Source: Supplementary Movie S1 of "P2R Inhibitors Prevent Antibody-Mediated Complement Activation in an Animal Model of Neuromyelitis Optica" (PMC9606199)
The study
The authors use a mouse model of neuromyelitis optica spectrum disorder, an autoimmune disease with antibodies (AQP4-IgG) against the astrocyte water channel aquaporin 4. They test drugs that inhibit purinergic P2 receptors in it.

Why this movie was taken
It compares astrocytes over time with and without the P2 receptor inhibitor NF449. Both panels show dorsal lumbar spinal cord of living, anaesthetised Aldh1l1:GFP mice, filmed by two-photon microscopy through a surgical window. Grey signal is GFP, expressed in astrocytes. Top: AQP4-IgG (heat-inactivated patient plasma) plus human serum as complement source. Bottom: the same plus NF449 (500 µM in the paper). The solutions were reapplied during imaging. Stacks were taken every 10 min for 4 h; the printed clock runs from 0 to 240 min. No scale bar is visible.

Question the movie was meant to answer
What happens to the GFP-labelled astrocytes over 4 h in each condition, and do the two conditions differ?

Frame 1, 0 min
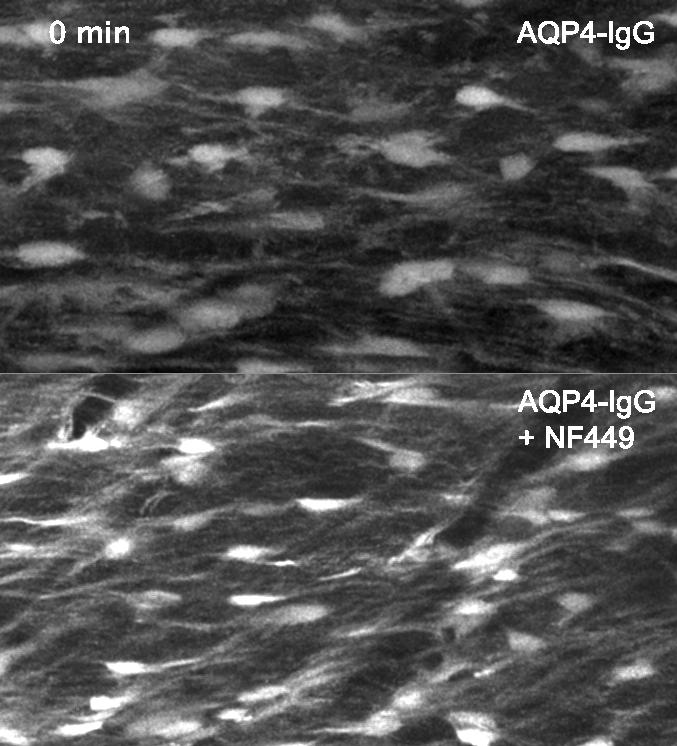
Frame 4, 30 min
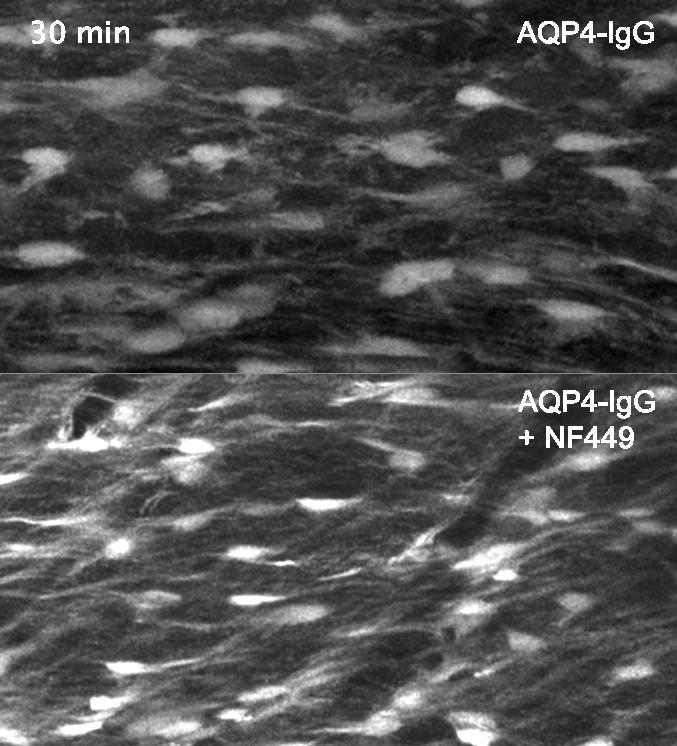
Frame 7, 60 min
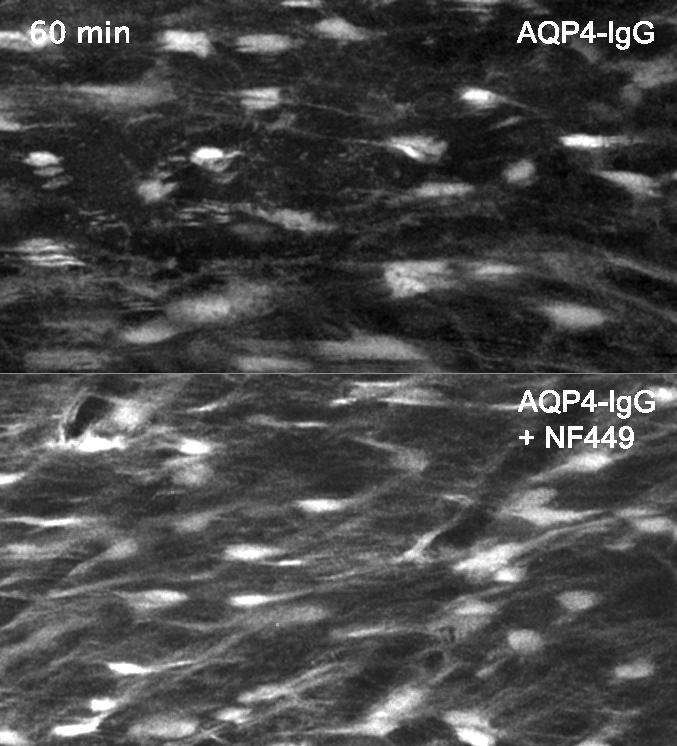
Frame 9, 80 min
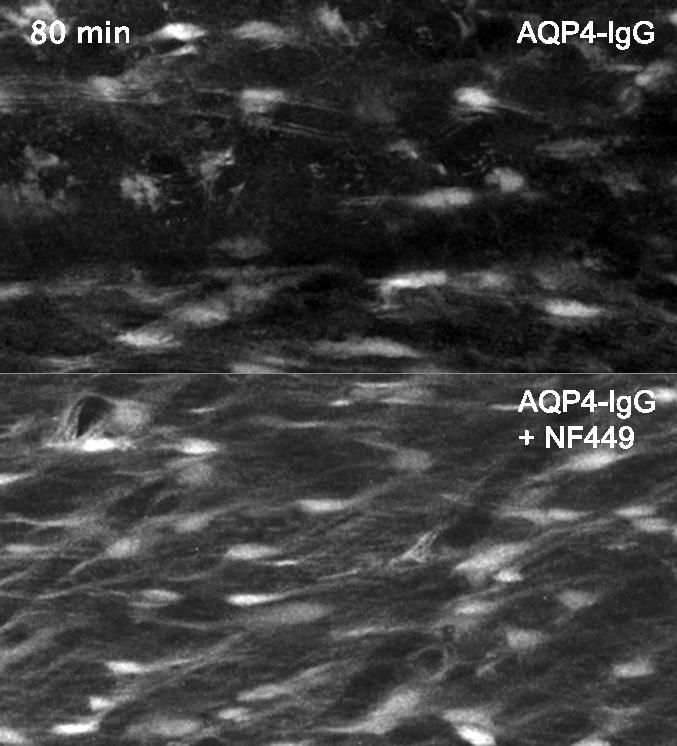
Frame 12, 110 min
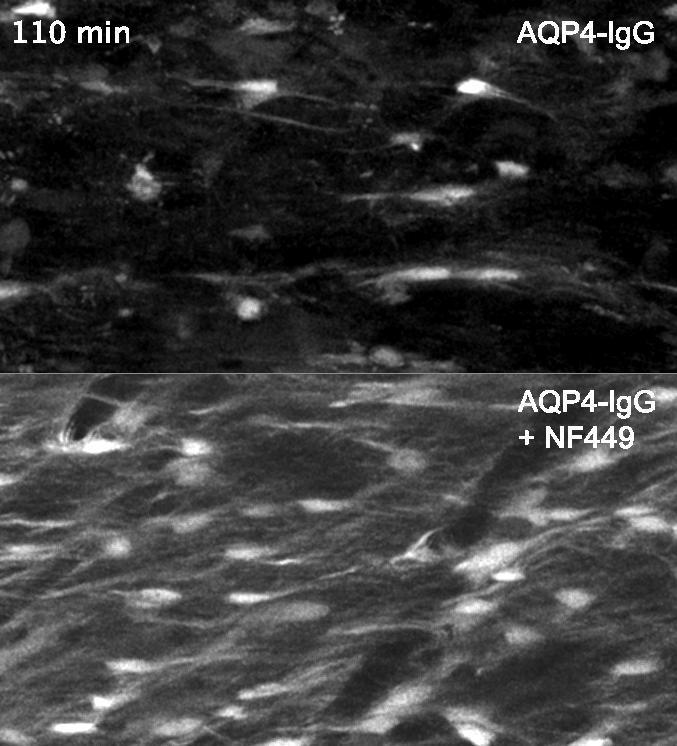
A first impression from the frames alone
Astrocytes become compact and often brighter as the process mesh thins, before any soma is lost. Seen: between 40 and 70 min somata become smaller, often brighter and sharply outlined while the mesh between them darkens. By the notes' measurement, median soma area falls by about half. NF449 somata do not show this. Established: membrane attack pores are usually expected to admit water and swell cells, but red cells attacked by a bacterial pore-forming toxin can shrink first through calcium-activated potassium and chloride channels. Inference: a sublytic, volume-losing phase may come before swelling and rupture here. Process failure ahead of the soma is a second reading. A small depth shift could contribute, but brightening together with shrinkage across many cells makes it a weaker sole cause.

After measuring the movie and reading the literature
Attacked astrocytes look smaller and brighter before vanishing
In one mouse spinal cord attacked by neuromyelitis antibodies and complement, 17 of 18 tracked astrocyte cell bodies looked smaller and brighter in at least one image before they lost their fluorescence, but whether they really lost water or volume is untested.

The appearance is real, but its cause is not settled. Soma volume, GFP per cell, calcium and membrane integrity cannot be tested in this movie, and two tests run as checks went against the stronger reading.

In the AQP4-IgG panel, 18 tracked astrocyte bodies kept their size to 40 min. Median outline area then fell to 0.84, 0.64 and 0.61 at 50, 60 and 70 min, and peak brightness rose to 1.10, 1.17 and 1.23, as the process mesh darkened. The joint smaller-and-brighter change was present at 50-70 min in 14 of 18 cells and in none of 21 unsaturated NF449 cells; before each cell's loss it was seen at least once in 17 of 18, against 1 of 21 at any time from 40 min with NF449. Area alone is noisy with NF449 (8 of 21 dip), so the joint change is what separates the two. It survives display gamma and threshold changes.

What speaks against real volume loss: onset clusters at 50-60 min in 13 of 17 cells and does not predict when each is lost (Spearman 0.10, p=0.71). That near-synchrony suits a field-wide cause, either shared exposure to antibody or a shift in depth. Signal in a fixed ellipse is flat after background subtraction but falls to 0.85 without it, so retained GFP is not shown. Fine mesh correlation falls even where cells die late, through mesh loss or depth. Against a pure depth shift, no tracked cell enlarged past 1.2 at 60-70 min and four cells started later, at 70-90 min.

Corrections to the first report: onset is 50 min; the fall is about 40%; two cells meet the loss criterion by 70 min. Frames 1 and 4 are identical, and frame 7 is motion-distorted.

No tracked cell was consistently enlarged first, but images are 10 min apart. Dim enlarged outlines appeared at or after loss in 5 of 18 cells, including a broad cloud at 100 min: swelling or leaked GFP.

The paper scores survival, skips 50-70 min in Fig. 1B, and does not discuss soma size in the passages read. Shrinkage before lysis is known in toxin-treated red cells, and pore-dependent retraction in cultured astrocytes runs through actin, not calcium or sodium influx, so the channel mechanism is one option among several. The group's earlier model papers were not available. The raw z-stacks would decide.

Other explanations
1) Loss of processes and haze around the soma, so the outline retreats to the core: about 20%. For: mesh darkens in parallel, raw ellipse signal falls. Against: peak rises above 1.1 in 14 and 13 of 18 at f7, f8.
2) Depth or focus shift: about 20%. For: onset clusters at 50-60 min and is unrelated to loss time; mesh correlation falls in late areas (0.63 to 0.53 at f7), 0.06 in one region at f9; some cells re-expand at f9. Against: one-directional change; four later-starting cells. Not excluded.
3) Display gain or gamma: about 3%; late cells c14 and c16 do not brighten at f6, gamma does not remove the shrinkage.
4) Effect of serum, solution change or imaging unrelated to antibody: about 7%; NF449 animal had the same serum, but no antibody-free serum is shown.
Within real condensation, water loss, actin retraction and pyknosis cannot be separated.

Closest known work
Nearest opened: PMC3705273: red cells under E. coli alpha-hemolysin shrink via KCa3.1 and TMEM16A before swelling and lysis. Same: shrink before lysis. Differs: red cells, toxin, volume and channel evidence.
PMC3210454 (opened): sublytic pneumolysin makes cultured astrocytes retract within 30 min; needs pore-forming capacity and actin, not calcium or sodium influx. Same cell type. Differs: culture, non-permeabilised cells, no complement.
PMC3661909 (opened): NMO tissue; in complement-free lesions enlarged perinuclear cytoplasm and condensed nuclei. Fixed tissue.
PMC9030581 (opened at keywords): only cites Netti 2021 on AQP4-IgG and Müller cell volume; that study was not opened.
PMC7339222 (abstract only): epsilon toxin shrinks then swells red cells.
Left as new: the smaller-and-brighter stage in astrocytes under antibody and complement in living cord. The group's earlier model papers (source refs 32, 33) were not found by search or read, and may describe it.

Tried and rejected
Gain/gamma as sole cause: rejected. Lateral drift: shifts under 1 px through f7, about 2 px at f8. Noise in the outline measure: NF449 area alone is noisy (8 of 21), but the joint change is 0 of 21 at f6-8. My own earlier argument that compaction follows each cell's own loss time is withdrawn: onset and loss are uncorrelated. My earlier use of flat integrated signal as evidence for conserved GFP is withdrawn: it depends on background subtraction. Depth shift: not excluded.

